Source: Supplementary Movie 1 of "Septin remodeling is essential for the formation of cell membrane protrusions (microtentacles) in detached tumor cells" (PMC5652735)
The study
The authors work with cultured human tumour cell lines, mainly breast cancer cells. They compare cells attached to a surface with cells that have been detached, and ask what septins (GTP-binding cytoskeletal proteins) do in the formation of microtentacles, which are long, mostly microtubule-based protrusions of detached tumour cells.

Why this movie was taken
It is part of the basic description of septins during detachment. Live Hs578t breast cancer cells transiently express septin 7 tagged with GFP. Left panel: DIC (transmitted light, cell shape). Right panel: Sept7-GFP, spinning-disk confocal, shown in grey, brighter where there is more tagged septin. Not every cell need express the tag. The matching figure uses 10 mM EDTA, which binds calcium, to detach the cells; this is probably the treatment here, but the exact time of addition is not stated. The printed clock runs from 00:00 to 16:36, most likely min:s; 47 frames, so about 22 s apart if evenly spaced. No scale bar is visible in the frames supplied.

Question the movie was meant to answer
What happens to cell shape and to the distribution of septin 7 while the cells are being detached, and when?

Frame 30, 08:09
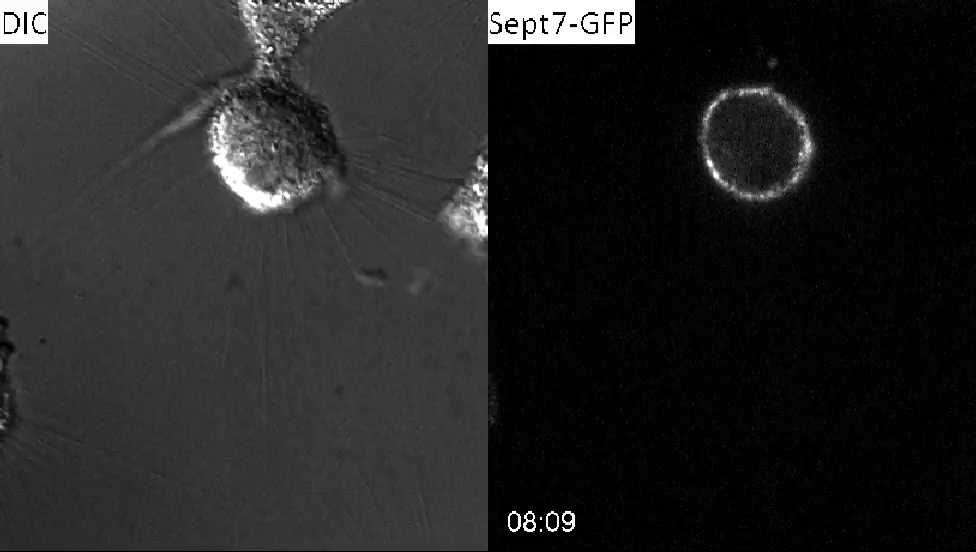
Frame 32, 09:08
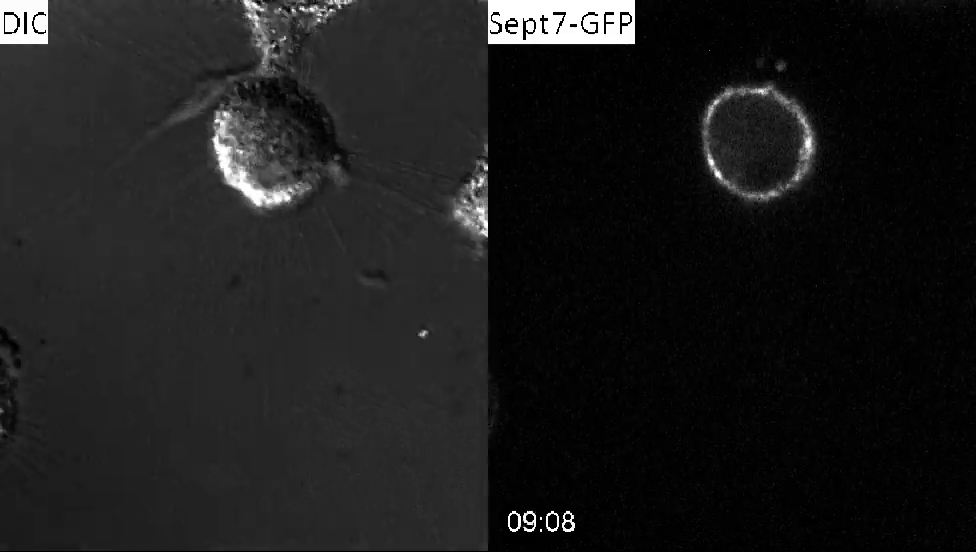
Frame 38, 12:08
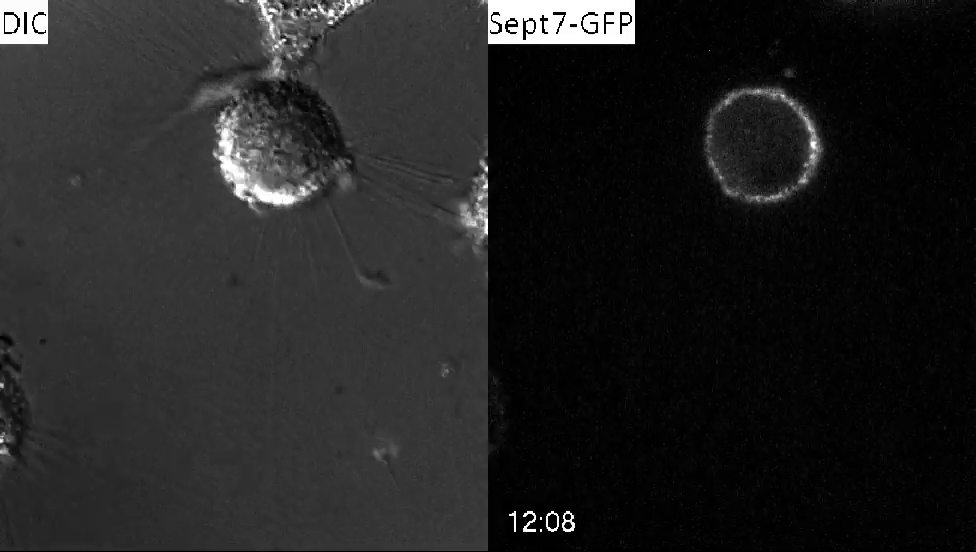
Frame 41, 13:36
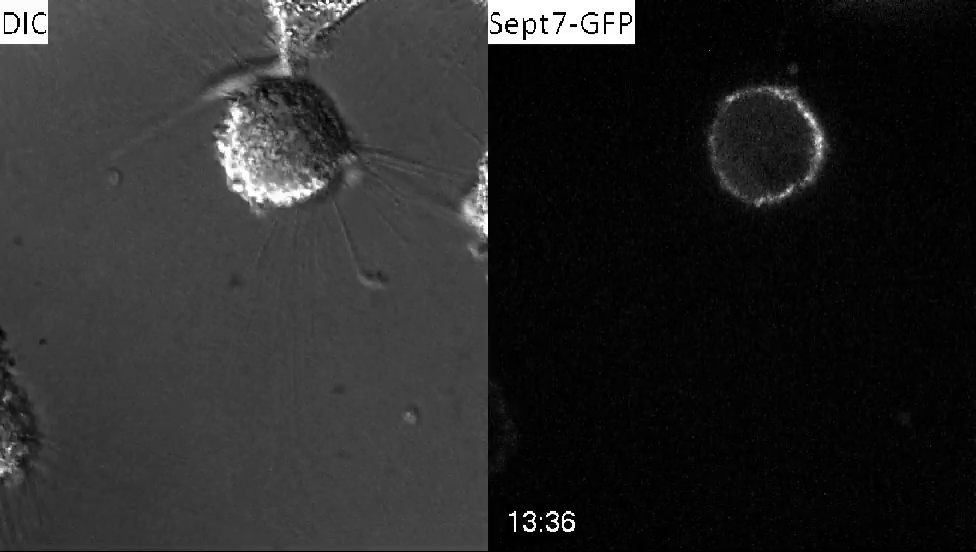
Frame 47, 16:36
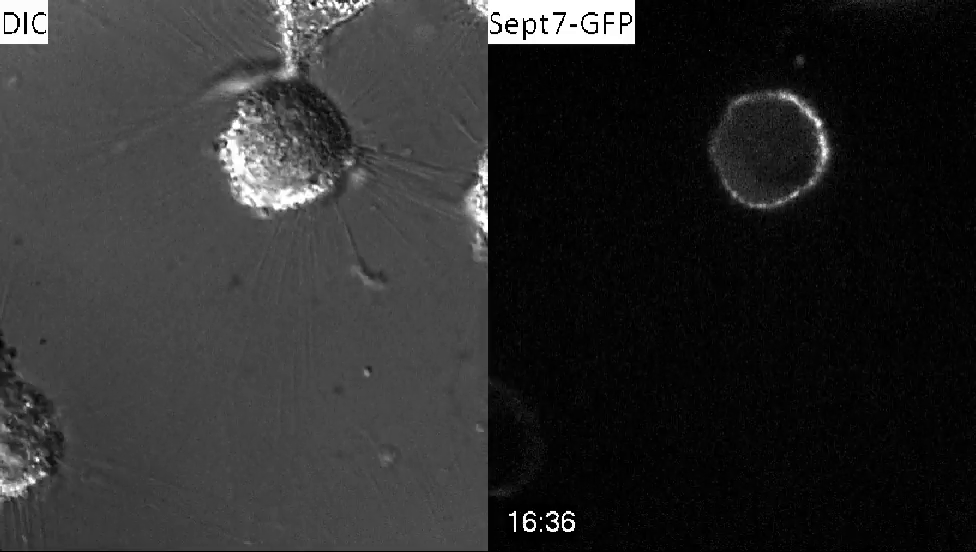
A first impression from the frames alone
The septin shell becomes lopsided after rounding has finished, and the weak side coincides with a rough, knobbly margin. Seen: the shell hardly changes in size, yet the rim facing the tethered neighbour stays bright while the opposite rim fades and ends faint and slightly flattened. Short knobs appear on that faint margin over about the same period. Uniform bleaching cannot produce a one-sided change. Known: in other cells septins support cortical rigidity and can shape blebbing. Inference: either septin leaves one stretch of cortex and lets it become unstable, or blebbing and folding dismantle or disperse septin there, or residual anchorage on the other side stabilises it. Cell tilt in a single confocal plane is the main alternative. The transmitted light also dims over part of this interval and drifting particles are present, so a disturbance of the medium cannot be excluded as a trigger.

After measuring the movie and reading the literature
Rounded cell's septin shell turns one-sided
In one detached breast cancer cell, the even septin shell formed on rounding loses half or more of its signal on one side within minutes, as shifting knobs appear on roughly that side; which comes first, and why, is untested.

When Hs578t cells detach, septin 7 leaves filaments and forms a shell at the cell surface, and the paper reports this. In the one cell that can be measured here, the shell does not then stay even.

Untested points come first. There is one cell, one plane and no membrane or actin marker. Cause, order and septin per membrane area cannot be determined.

What is seen: from frame 26 to 32 the west rim has 0.95 of the east rim's intensity; by frame 36 it has 0.55 and by the end 0.38. The west and south-west lose about half or more, the east holds, and the north-east gains up to a third. Width of the western band is unchanged while its total falls, and the interior is steady. The pattern fades in place, so rotation is unlikely, and uniform bleaching cannot raise one side.

Knobs that change each frame appear on the western margin from frame 34 and look bleb-like. Their link to septin loss is weaker than the first reader wrote. The sector with deepest loss has a mostly smooth edge to frame 43 by my measure. An angular correlation seemed to support the link, but without two noisy bins it vanishes for frames 34-42 and remains negative only in frames 43-47. No lead or lag was found. In the paper's Figure 3, detached cells with inhibited or depleted septin look smooth, which speaks against septin loss alone producing knobs.

The best explanation is late one-sided redistribution of cortical septin. Sinking or tilt remains a real rival, since the cell widens by 6-9% and shifts, as does dilution over new membrane. The transmitted light reaches its minimum exactly at onset, so a disturbance of the medium could be the trigger.

Repetition: none of four other movies shows the late change, and only one images septin; there the asymmetry is present from retraction on. Among still images, one of two cells in Figure 2D has a bright rim opposite a dim bulging side, and a detached H1299 cell in Supplementary Figure 2 has an uneven septin rim with a nearly even membrane stain. These show that uneven shells occur, not that they arise late or with knobs.

One-sided blebbing opposite an enriched cytoskeletal protein is known for vimentin, and septin enrichment at blebs is reported in melanoma. What remains new is a time course in one cell. Z-stacks with membrane and actin markers in more cells would decide it.

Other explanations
(1) Tilt, focus or sinking, about 22%. For: 6-9% wider, sideways shift, rim total down about 20%. Against: width constant while integral halves (that oblique membrane would broaden the band is inference), steady interior, tether-foot contrast steady. No z-stack, so not excluded. (2) Same septin diluted over new or folded membrane at the knobs, about 18%. For: knobs on that side. Against: no band thickening; 200-245° fades most with little edge roughness. No membrane marker. (3) Rotation, about 3%: best frame-to-frame correlation at zero shift in frames 33-47. (4) Bleaching or display scaling, about 2%: NE rises, W falls, no clipping. Possible trigger, not an optical cause: DIC background falls from 76 to 39, minimum at frames 33-34, evenly over the field, GFP background rises from about 2 to 4; this coincides with onset, so disturbance of the medium is open. Knobs causing septin loss, septin loss causing knobs, and anchorage on the E side stabilising septin are all untested; the largest gain is NE rather than due E.

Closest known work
Nearest opened: PMC5652735 (source): same cells and treatment; Fig 2D already shows an uneven end state. PMC10778383 (passages): HT1080 cells with one-sided blebbing lack vimentin at the blebbing edge and are enriched opposite; different protein. PMC10753850 (commentary on Weems et al., passages): bleb curvature enriches septins in melanoma; here part of the knobby side is septin-poorer, but blebs are not resolved, so this is not a contradiction. Seen as search openings only: PMC4807848 (excess surface of rapidly rounded cells stored in bleb-like protrusions); PMC11387490 (septin 7 in knob and loop domains after membrane injury). Gilden 2012 appeared only as a reference, and the id I recalled, PMC3255977, was unavailable. Left as new: only the time course, an initially even shell becoming one-sided after rounding, in one cell.

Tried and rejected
Texture-based DIC edge was unusable (many nan) and replaced by an intensity edge, which still fails on the dark NE side. Angular correlation looked supportive but depended on two noisy southern bins, so it is not used as support. Lead/lag test showed no consistent sign. Fibre contrast was contaminated by the cell edge before frame 28 and lower-left contrast by the cell entering the crop. Movie 4 sector values have mask jumps; only the persistent NE excess is used.

